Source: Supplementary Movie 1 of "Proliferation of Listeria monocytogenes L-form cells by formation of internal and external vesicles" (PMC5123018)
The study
L-forms are bacteria that live without a cell wall. The authors use a stable L-form derived from L. monocytogenes strain EGDe, which grows in liquid or on soft agar without penicillin, and study how such cells grow and multiply using live imaging, micromanipulation of single cells and fluorescent reporters.

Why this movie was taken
It is part of the basic live-imaging description of untreated L-forms. Cells from a 1-3-day-old liquid culture were spun gently onto a glass-bottom dish, covered with soft-agar growth medium to limit drifting and Brownian motion, and kept at 32 °C on a Leica SPE confocal microscope with a 100x oil objective. It is a single greyscale panel in transmitted light (probably phase contrast), with no fluorescent marker described; cells look dark on a grey background. The printed clock runs from 0 to 149 min over 150 frames, so about 1 min per frame. No scale bar is visible in the two frames seen.

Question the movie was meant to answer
What happens to the shape, size and number of individual wall-less cells as they grow over time?

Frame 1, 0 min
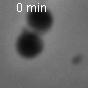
These Listeria have lost the peptidoglycan wall that normally makes them short rods and withstands turgor, so each L-form is cytoplasm bounded only by a fluid membrane. Walled Listeria divide when an FtsZ ring directs a septum inward. In other L-forms, proliferation does not need that machinery: membrane synthesis outpaces volume growth, and the excess surface bends into blebs, tubes or internal vesicles that may separate. Whether a fragment counts as offspring depends on whether it inherits a chromosome and enough cytoplasm to grow. The movie asks which shape changes accompany growth here, and whether they raise cell number.

At the start, two large cells of similar size lie almost touching. Both are nearly spherical, as expected when membrane tension rather than a wall sets shape, and both are uniformly dark, consistent with dense, intact cytoplasm rather than lysed ghosts. The lower cell has a small shoulder on the side facing its neighbour, and faint material lies in the gap; these could be an early bleb, a remaining tether or a small vesicle out of focus. The pair may be sisters or may have been brought together by spinning. A much smaller, fainter body lies apart, perhaps a vesicle or debris. No growth or division can be judged yet.

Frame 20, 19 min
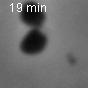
The lower L-form deforms without growing: nearly round until about 11 min, it becomes a blunt, angular egg between 11 and 12 min and stays so. Its outline shrinks by about a tenth in that same minute, as the pair shifts, then holds. So sudden a change is not growth; the cell may have turned to show a narrower face, or been squeezed by its neighbour or the agar. A wall would prevent such a shape, whereas a fluid membrane with some surface to spare can bend at little cost. Excess membrane synthesis is a plausible source of that slack.

A small protrusion on this cell swings around its free side from minute to minute: beside the neighbour at 3, 5 and 10 min, on the flank at 1, 7 and 16 min, and on the far side at 6, 8, 12-14 and 18 min. It is not visible at 19 min. Such quick swinging fits a short, flexible membrane strand moved by Brownian motion better than a growing bleb, though rotation of the cell could contribute. In another recording from this study, thin strands on L-forms also whip about.

The two cells now taper toward each other across a narrow, fainter junction. This could be a membrane strand or simple adhesion, and cytoplasmic continuity cannot be judged. They remain two large cells, with no division seen.

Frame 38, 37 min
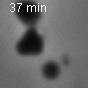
The paired L-forms are being reshaped around their junction, with little change in size. The lower cell goes progressively from a blunt egg to a pear, its apex drawn toward the neighbour and its far side flattened between two rounded corners, while the neighbour narrows toward the same point. Its outline widens by less than a tenth, which flattening could give as easily as growth. A membrane strand or adhesion under tension could draw out such tapers, but would not by itself explain the flattened far side; spare membrane probably lets the cell leave the spherical form. The faint junction persists, without visible separation or proof of shared cytoplasm.

A third, smaller L-form appears at 20 min, blurred and overlapping the faint body, so it has come from outside the plane or the field and is an arrival, not offspring. It does not drift past: it jumps back and forth around the faint body, lying between that body and the pair at 21 min, on the far side at 22 and 24-29 min, and nearer again from 34 min. Brownian motion in soft agar explains the jumps, but something, perhaps a flexible strand or a pocket in the agar, keeps it nearby. It stays round, making a general effect of the medium a less likely cause of the pair's distortion, though local agar pressure remains possible. Its paleness at 30-33 min reflects focus, since it is dark again by 34 min. The faint body turns without enlarging, giving no sign of growth.

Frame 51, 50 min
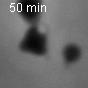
The lower L-form now carries what is probably a pale vesicle or bleb at the junction with its neighbour. A small light, rounded area appears beside the apex at 39 min, becomes clearer and somewhat larger by 46-48 min with a faint rim, and persists at 50 min in a concave notch in the cell's flank. Its paleness suggests little dense cytoplasm, so it could be excess membrane enclosing dilute fluid. Other recordings in this study show L-forms with similar pale, thin-rimmed vesicles at their edges, making a mere optical halo less likely; an outside vesicle pressing in remains possible. It cannot be counted as offspring.

The cell body sharpens from a pear to a triangle with a tilted far side, without clear growth. The junction stays faint, and the pair has not separated.

The third L-form stays round and similar in size while moving back and forth around the faint body, touching or overlapping it at 39, 44 and 50 min. Brownian motion explains this, perhaps restrained by a tether; their contact is not budding.

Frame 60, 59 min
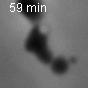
The lower L-form is now pushing out a broad, cytoplasm-filled lobe, its clearest directional shape change so far. The corner opposite its neighbour projects by 52 min and lengthens to a blunt arm by 59 min, while the other far corner rounds and draws in. Cytoplasm is therefore probably flowing into the arm, which is as dark as the body, unlike the pale vesicle. An elongated form needs more membrane per volume than a sphere, so this fits surplus membrane synthesis, which drives proliferation in other L-forms (PMC4244569). The outline widens by about a tenth, but volume growth cannot be measured and agar forces may contribute. The tilted far side at 50 min was probably the start of this lobe. No neck has closed and no daughter has separated.

The round third L-form touches the arm's tip at 59 min, but lay well apart a minute earlier, so this is an encounter, not budding. Since its arrival it has never strayed more than about two of its own diameters from the faint body, although it often jumps most of a diameter in a minute. That favours a long, flexible tether or an agar pocket over free diffusion. The pale vesicle and the faint junction persist.

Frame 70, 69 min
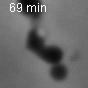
The lower L-form is redistributing its cytoplasm into the new lobe, becoming a two-part cell. The slender arm has a broad, rounded tip by 61 min and enlarges slowly; between 67 and 69 min it swells into a dark bulb while the original body narrows and begins to pale. Without a wall, cytoplasm can probably flow along the broad bridge, and membrane tension would favour a rounder, wider lobe. The bulb's darkness fits a thicker cytoplasmic layer, though a focus shift could contribute. Because the body shrinks as the lobe fills, this is mainly transfer rather than demonstrated growth. A notch marks only one side of the bridge, so no division has occurred.

The junction with the upper neighbour lengthens into a faint strand, favouring a membrane tether over simple surface contact, though shared cytoplasm remains unproven. The pale vesicle moves with the retreating apex, suggesting attachment to this cell. The third L-form parts from the lobe and touches it again without changing size, but it no longer roams: its jumps are less than half their former length and it stays beside the lobe. Weak adhesion or crowding in the agar probably holds it there, more than repeated chance contact.

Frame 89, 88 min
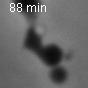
The lower L-form is consolidating its lobe into a nearly spherical compartment. The bulb widens and rounds up, mostly by about 78 min, then holds its size, becoming most nearly circular at 88 min. Unlike in the previous interval, the original body keeps its outline while the bulb fills out, so some net growth is possible. But the body also becomes steadily paler while the bulb stays dark and the third L-form does not change, so the body is probably thinning in depth as its cytoplasm drains toward the bulb.

The bridge narrows slightly, to a little under half the width of the original round cell, pales, and now curves in on both sides, an early hint of a neck. Membrane tension that rounds the two ends could produce this without a septum, but the bridge is still broad, so cytoplasm probably remains continuous and no daughter has formed.

The third L-form stays beside the bulb, apart from a brief parting soon after 69 min, with its size unchanged and its movements shrinking further. Weak adhesion or agar confinement remains the likely reason. The faint body lies closer to the bulb mainly because the bulb has widened, so its closeness is not budding. The strand and pale vesicle persist.

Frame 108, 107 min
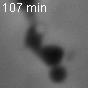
The lower L-form's bulb is fluctuating in shape, so the near-sphere at 88 min was temporary rather than a committed step toward separation. The bulb is already a broad oval by 94-95 min, varies from minute to minute, and by 107 min is a rounded triangle, with a flattened side and a blunt corner facing away from the original body. Its size does not clearly increase, so this is reshaping rather than demonstrated growth. A floppy membrane with surface to spare would wander like this, and a similar angular stage came before the first lobe, but agar pressure or adhesion to the third L-form could also pull the bulb out of round. That neighbour stays round and unchanged in size.

The bridge remains continuous and keeps its width, but it and the original body go on paling relative to the bulb. Continued thinning as cytoplasm drains would do this; softer edges on the body show that a focus shift also contributes after about 100 min. No daughter has separated. The pale vesicle fades after 101 min but can still be made out in its notch at 103, 105 and 107 min, so it has not ruptured. The strand to the upper neighbour persists.

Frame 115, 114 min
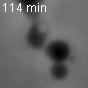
The lower L-form appears to divide: its bridge breaks within about a minute, leaving two separate dark bodies. The bulb is oval at 108-109 min and rounder by 111-112 min, yet the bridge is still continuous and as wide as before at 113 min, though paler than at any earlier time. By 114 min a pale gap has replaced it, the bulb has snapped to a near-sphere and shifted away, and the original body's broken end has rounded off. Both ends stay dark, so their membranes have probably resealed without lysis.

The bulb darkens at the moment of the break, while the original body and the third L-form do not. That fits a bulb made thicker by rounding up and perhaps by taking in the bridge's contents. A wall-building septum would usually narrow the neck progressively; this sudden failure of a bridge that had paled but not narrowed fits tension-driven collapse of a thinning membrane bridge. Such spontaneous scission without a septum is reported for other L-forms (PMC4244569). A blunt point on the bulb faces the old body across a narrow gap, so a thin tether below resolution could remain.

The products are unequal, the bulb being larger and darker, and whether each holds a chromosome is unknown. The angular bulb at 107 min was a passing fluctuation, not a retreat from separation. The strand to the upper neighbour and the third L-form's contact persist.

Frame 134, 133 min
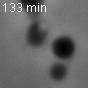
The separation now looks like a real division: over 19 min the former bulb neither rejoins the original body nor lyses. It does not retreat steadily. After the break it stays at nearly the same distance for about ten minutes, with a blunt point toward its parent across a narrow grey gap; then at 124-125 min it steps away, the gap clears, and the point disappears. The daughter is almost perfectly round from then on. A residual membrane tether that finally broke or was pulled in would explain this abrupt release, though no thread is resolved. Membrane tension can then settle the daughter into a sphere.

The original body stays pear-shaped, probably because the strand to its upper neighbour still holds it. Both products' outlines are slightly larger by 130-133 min, by well under a tenth for the daughter and about a tenth for the parent, while the third L-form's is unchanged. This could be slow growth, but so small a change is also within reach of flattening or focus.

The third L-form separates from the daughter at the same 124-125 min step, so their contact was reversible. The small corner on the daughter at 130 min is probably the faint body touching it, not a bud. The pale vesicle is clear again in its notch, so its earlier fading was mainly loss of focus.

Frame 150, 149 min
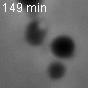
The two division products stay apart to the end, 35 min after the bridge broke, so the split is stable over this period. The daughter stays dark and nearly spherical, as membrane tension predicts for intact cytoplasm without a wall, and becomes only slightly less regular at 149 min. Since the break its outline has widened by under a tenth and the parent's by about a tenth, while the third L-form's has not changed. That is the first hint of growth in size, but it is small, and flattening or focus could produce it. Neither product starts a new lobe.

A faint link appears in the gap between parent and daughter on some frames at 144-147 min, plainest at 146 min, and is barely visible at 149 min. A thin membrane tether moving in and out of focus could explain it, so my suggestion that the tether had broken or been pulled in is less secure; drifting material is also possible. The daughter's opposite corner again probably reflects the nearby faint body.

The parent remains pear-shaped, with its vesicle and upper strand, and the third L-form stays round and separate. The original pair has thus yielded three large bodies by unequal lobe formation and bridge failure, with little demonstrated volume growth; chromosome inheritance and later proliferation remain untested.

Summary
Without a peptidoglycan wall, these Listeria L-forms are shaped by membrane tension, the ratio of membrane area to volume, and their attachments. At 0 min two nearly spherical cells lay side by side. The lower one turned angular at 11-12 min and by 50 min was pear-shaped and then triangular, tapering toward a faint junction with its neighbour. From 52 min it pushed out a lobe, which filled with cytoplasm at 67-69 min while the original body narrowed and began to pale, and rounded by about 78-88 min before fluctuating between oval, triangular and round. The broad bridge paled without narrowing much, was still continuous at 113 min, and was gone at 114 min. The products held close together until 124 min, then stepped apart and stayed apart until 149 min, the larger nearly spherical and the smaller pear-shaped beside its neighbour. Surplus membrane probably allowed the lobe, and tension probably broke the bridge; neither was measured. A smaller third L-form that arrived by 20 min stayed round, so it was not offspring.

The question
The movie answers the question partly. Shape is clear: a wall-less cell leaves the sphere (50 min), forms an unequal two-part cell (69 min) and splits abruptly (113-114 min), leaving bodies that remain separate at 149 min. Number is fairly clear for this cell: one body became two, although a fine tether may remain, and whether both are viable is unknown. Growth is barely shown. The two products together have roughly the volume of the starting cell, within the error of blurred outlines. After the split both outlines widen by about a tenth while the third L-form's does not, which hints at slow growth but could be flattening or focus. One division cannot show how typical this route is, and the upper neighbour is mostly out of view.

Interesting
First, the outlines at 0 and 149 min suggest total surface rose by roughly a quarter while volume changed little. Membrane may have been added or drawn from folds, making surface excess the driver, as reported for other L-forms (PMC4244569). Confidence is low; three-dimensional imaging with a membrane dye, with and without inhibition of fatty-acid synthesis, would test this.

Second, the smaller product is much paler than its sister, and this did not begin at the split: the original body paled steadily from about 66 to 107 min as the lobe filled, then stayed pale, while the bulb stayed dark and darkened further when the bridge broke. Cytoplasm probably drained from one compartment into the other, leaving the parent thinner; softer edges after about 100 min mean focus contributes. Whether DNA was shared unequally is unknown. DNA labelling, quantitative phase imaging and isolating each product to test regrowth would help.

Third, a pale, rounded area with a faint rim stays in the notch beside the junction from 39 min to the end, fading only while focus was poorer after 101 min. Other recordings in this study show similar pale, thin-rimmed vesicles on L-forms, so it is probably a dilute vesicle attached to the cell rather than an optical halo. Membrane dye, cytoplasmic GFP and photobleaching would test its contents and whether the neighbours share cytoplasm.

